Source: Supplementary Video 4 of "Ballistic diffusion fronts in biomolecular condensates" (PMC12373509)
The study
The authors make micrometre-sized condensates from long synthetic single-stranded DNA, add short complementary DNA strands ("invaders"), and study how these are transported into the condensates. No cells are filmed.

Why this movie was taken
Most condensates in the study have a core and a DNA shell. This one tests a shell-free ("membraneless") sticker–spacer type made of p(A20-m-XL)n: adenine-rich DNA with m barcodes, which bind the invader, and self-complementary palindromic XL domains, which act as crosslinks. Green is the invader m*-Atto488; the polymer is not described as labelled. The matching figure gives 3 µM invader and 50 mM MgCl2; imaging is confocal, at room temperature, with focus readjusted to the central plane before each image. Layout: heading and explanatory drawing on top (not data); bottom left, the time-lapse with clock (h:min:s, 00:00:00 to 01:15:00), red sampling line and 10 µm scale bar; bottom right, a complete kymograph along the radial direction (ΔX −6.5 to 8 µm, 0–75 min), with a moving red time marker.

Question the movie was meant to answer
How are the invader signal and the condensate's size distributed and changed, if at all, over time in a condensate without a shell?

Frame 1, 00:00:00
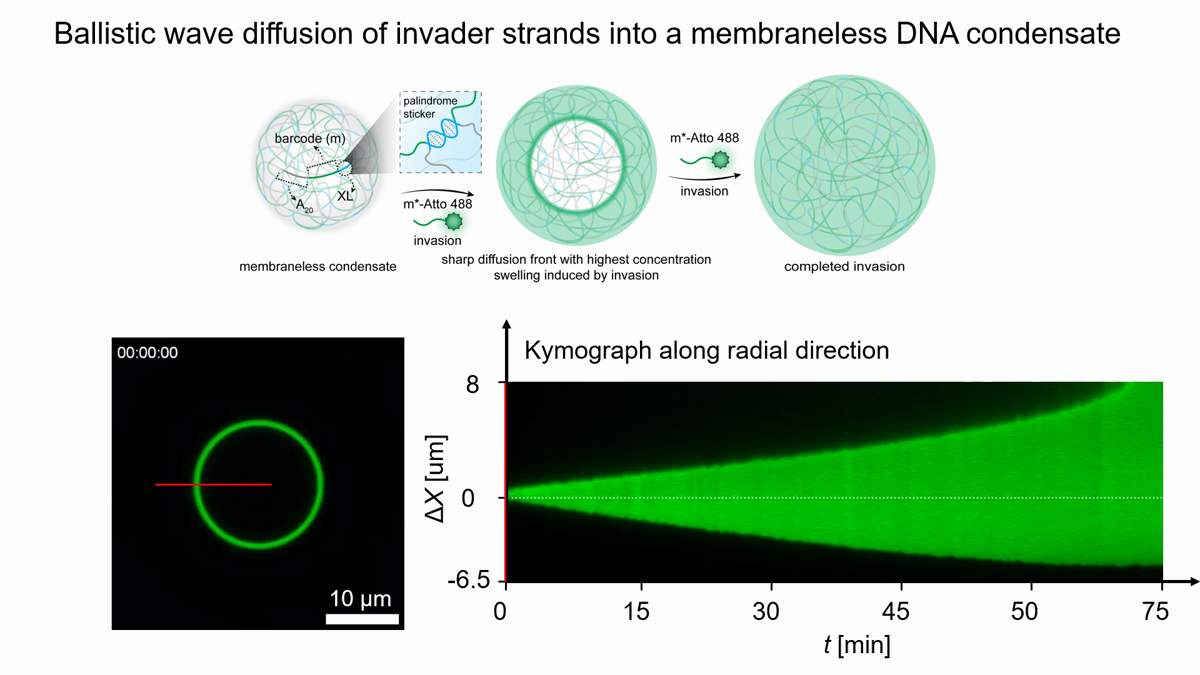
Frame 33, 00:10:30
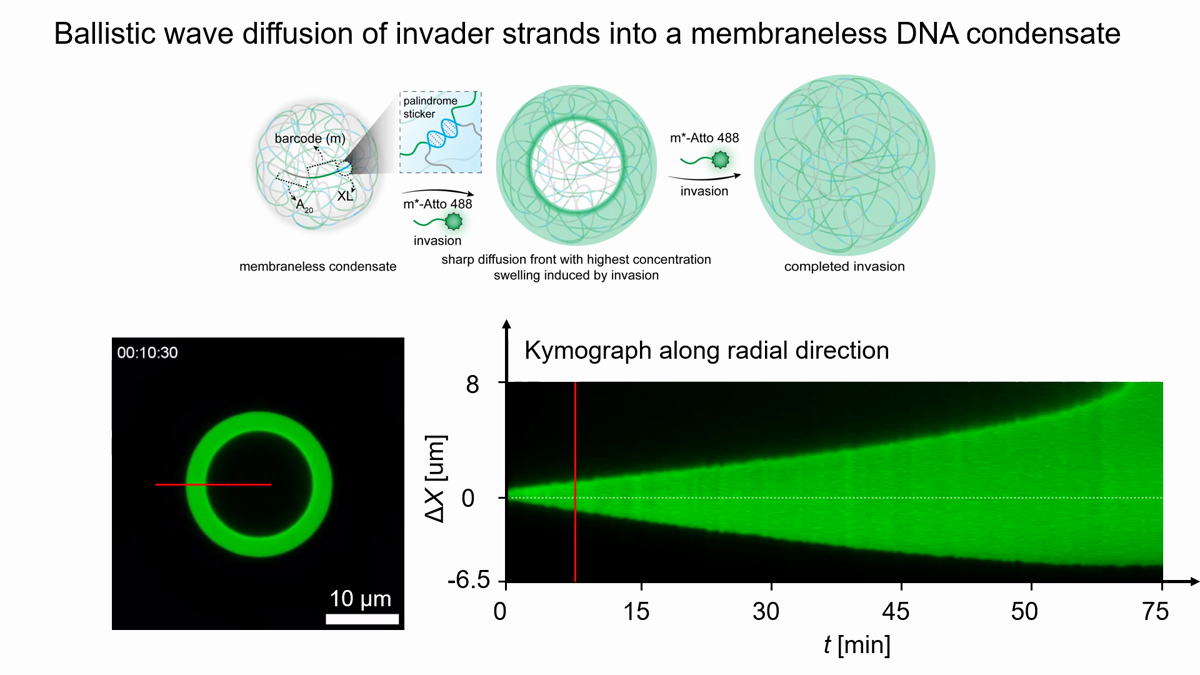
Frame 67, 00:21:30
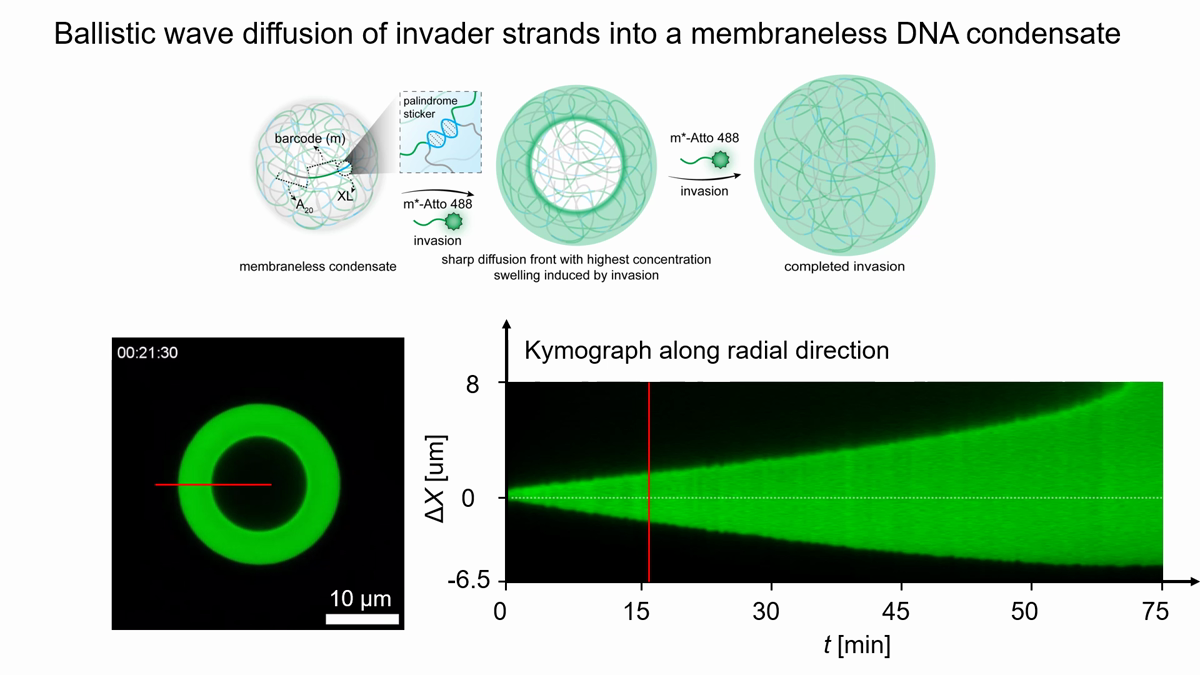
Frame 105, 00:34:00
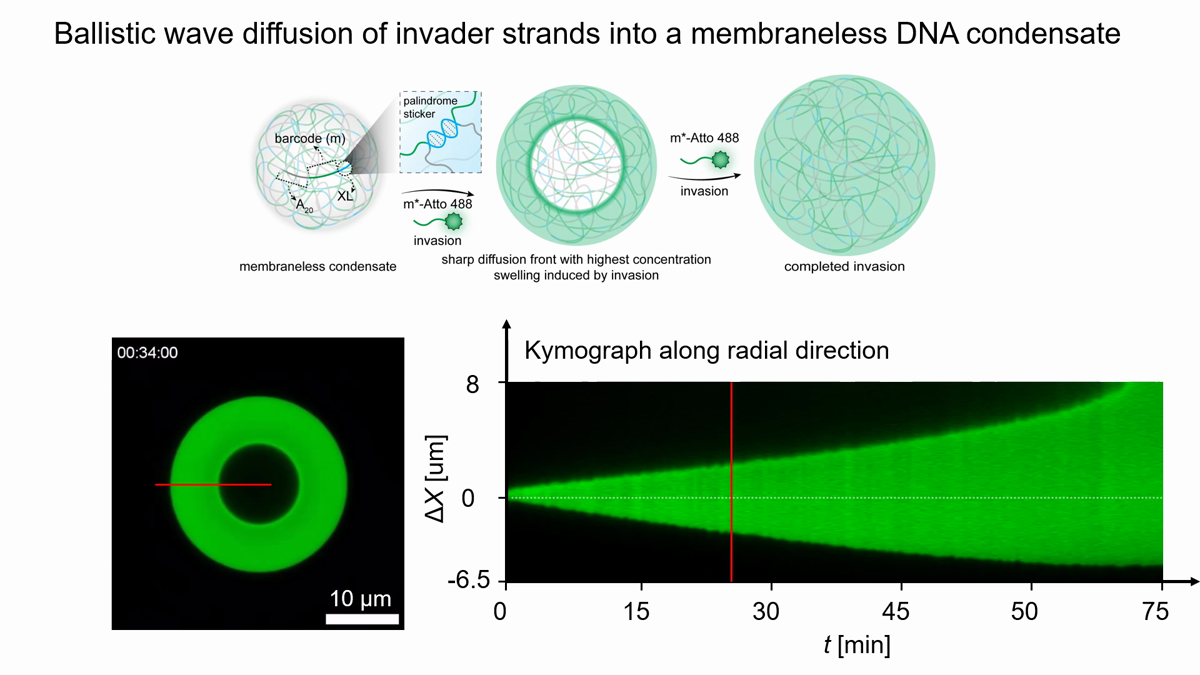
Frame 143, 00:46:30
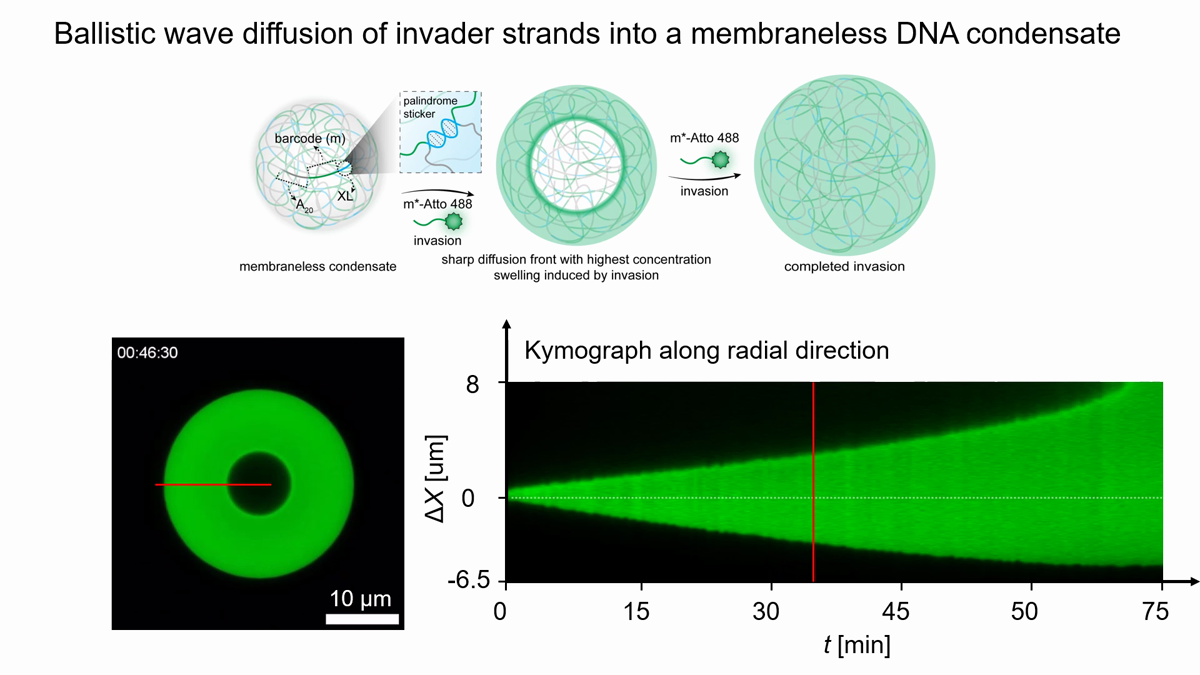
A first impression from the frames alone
Core area (radius squared) falls almost linearly with time, like the d-squared law of an evaporating droplet, rather than core radius falling at constant speed. The drawing and heading present a ballistic front. Core diameters in the notes (about 16, 14.5, 13, 11, 8.5 and 5-5.5 µm at 0, 10.5, 21.5, 34, 46.5 and 59 min) give a radius-squared loss of roughly 0.9-1.1 µm² per minute in every interval. The loss drops to about 0.6 only in the last ten minutes. In a fixed frame the front therefore accelerates throughout, and constant speed appears only as layer thickness, which adds outward swelling. From transport theory, quasi-steady supply to a shrinking absorbing sphere gives linear radius squared if the swollen layer and the surrounding solution have similar effective permeability. In that case no fast diffusive start is expected. The late shortfall is what a small extra resistance at the front would cause once the core is tiny. Inference: the steady front may be mostly supply-limited, with local front resistance secondary, rather than a purely front-limited (case II-like) wave. Measurement error is large for the smallest cores.

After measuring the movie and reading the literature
Invading DNA front speeds up well before end
As short DNA strands eat into a shell-free DNA droplet, the untouched core shrinks faster and faster from about ten minutes onward, following a curve between constant speed and constant area loss; the cause, whether convergence on the centre or limited supply of strands, is not settled.

The deciding tests (closure time against radius, flow, strand diffusion in this material) cannot be run on these files, and constant area loss holds as a law in only 1 of 4 condensates. What is seen is a front that accelerates; why it does so is untested.

In Video 4 a bright invaded layer grows inward into a dark core and outward by swelling. Front speed relative to the centre is 0.082 µm/min in the first ten minutes, dips to 0.073, then rises to 0.121 by 46-59 min and 0.208 at the end. Layer thickness grows at a nearly constant 0.17 µm/min, because outward swelling slows meanwhile. Area loss is not constant: it sags from 1.26 to 0.62 µm²/min at half level, or 1.21 to 0.83 with the ring peak, with exponent 0.60 or 0.55. Constant speed is clearly worse (rms 0.216 µm).

Acceleration after the early phase recurs in the three other movies. The area law does not: Video 1 sags like Video 4, Video 2 is close to constant (exponent 0.50, but filmed from mid-invasion), and Video 3 at 25 mM Mg gives about 0.35 with a poor fit.

Radius curves do not settle the cause. A local front whose speed rises as 1/R fits within 0.025 µm, but mixed or supply models have better AIC in four of five fits and tie in the fifth. My spherical version of the paper's local model, without volume swelling, speeds up at most 1.3-fold where the movie shows about 1.7-1.9-fold. These results count against my preferred local reading. Against supply stands magnitude: strands diffuse at about 92 µm²/s in invaded core-shell condensate, while the fit needs about 2.5 to 4 (my estimate). The inferred bath value also differs between movies, though one condensate each and a fast Video 2 make that comparison weak. By-eye Fig. 4j speeds scale roughly with concentration, which fits supply or a first-order front. I put the local front at 40%, front plus retarding layer at 30%, bath supply at 20%.

The paper calls displacement linear with acceleration at the end from merging fronts and smaller surface area. Its Extended Data Fig. 9e already bows before 60 min. Its simulations use a layer diffusion of 5000 µm²/s, so they do not probe layer resistance.

The nearest paper opened is the source itself; PMC13645380 gives the size-scaling logic for DNA condensate exchange. What remains new is modest: 'ballistic' is an approximation here, and the onset and shape of the acceleration are now measured.

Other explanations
1. Front resistance plus a retarding swollen layer (about 30%). For: mixed models have the best AIC in Videos 4 (half level) and 1; binding-retarded strand diffusion is reported in DNA hydrogels. Against: the 92 µm²/s measured (non-binding strand, core-shell); front+layer without an outside term collapses to front only (rms 0.219) and layer alone fails (3.7 µm).
2. Supply through layer and outside solution, the reader's view (about 20%). For: layer+outside fits at 0.030 µm; a simulation with D about 3 µm²/s on both sides gave n=0.57 and ratio 1.82; Fig. 4j speeds, read by eye, scale as concentration^1.1, as linear supply or a first-order front would. Against: the outside D inferred is about 4, 8 and 15 µm²/s in Videos 4, 1 and 2, where one bath value should serve; the membraneless front at 3 µM is about 4x slower than core-shell fronts at 3 µM (0.08 vs about 0.30 µm/min). Limits of that argument: one condensate each, different polymers, and Video 2 (1 µM, 0.13-0.19 µm/min before the end) is faster than the about 0.083 in Fig. 4j, so cross-movie comparison is weak.
3. Purely front-limited constant speed (<3%): systematic bow, rms 0.18-0.22 µm in all five fits.
4. Softening with time (<5%): rms 0.05-0.08.
5. Segmentation, drift or focus artefact (<3%): four edge definitions agree on the acceleration and the paper's displacement plot bows. The small early dip could be blur of a thin layer.

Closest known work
Nearest: PMC12373509 (opened; the source): same condensate, displacement plotted, late acceleration explained by convergence in 3D. Left as new: the acceleration measured from about 10 min, the exponent 0.55-0.60, and the comparison of front, layer and supply models.
PMC13645380 (opened): separates dilute-phase, interface and dense-phase limits in DNA condensates; diffusion limits scale as R², interface as R. Same logic, but FRAP exchange at equilibrium, not an invading swelling front.
PMC6318656 (opened, passages): probe diffusion in DNA hydrogels retarded by binding; no core-radius law in the passages read.
PMC5312762 (abstract only): constant-speed type II diffusion from concentration-dependent diffusion.
Shrinking-core kinetics and the d² law are textbook knowledge; searches 34 and 38 found no direct match.

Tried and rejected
First tracker was confused by overlaid graphics; discarded. Constant-speed, cubic-radius, layer-only, outside-only and time-softening models fit poorly. Instant swelling tied to core volume: rms 0.32 µm in outer radius. Local-model sweep: best ratio about 1.3; some slow-swelling runs are identical because the sphere filled before the swelling threshold was reached, so they test plain diffusion; the slab run did not finish within the time limit. Video 3 outer radius was clipped by my search range and not used; first images of Videos 1-3 and early Video 3 are unreliable. Ring-peak values in Video 2 start with a bad first point.

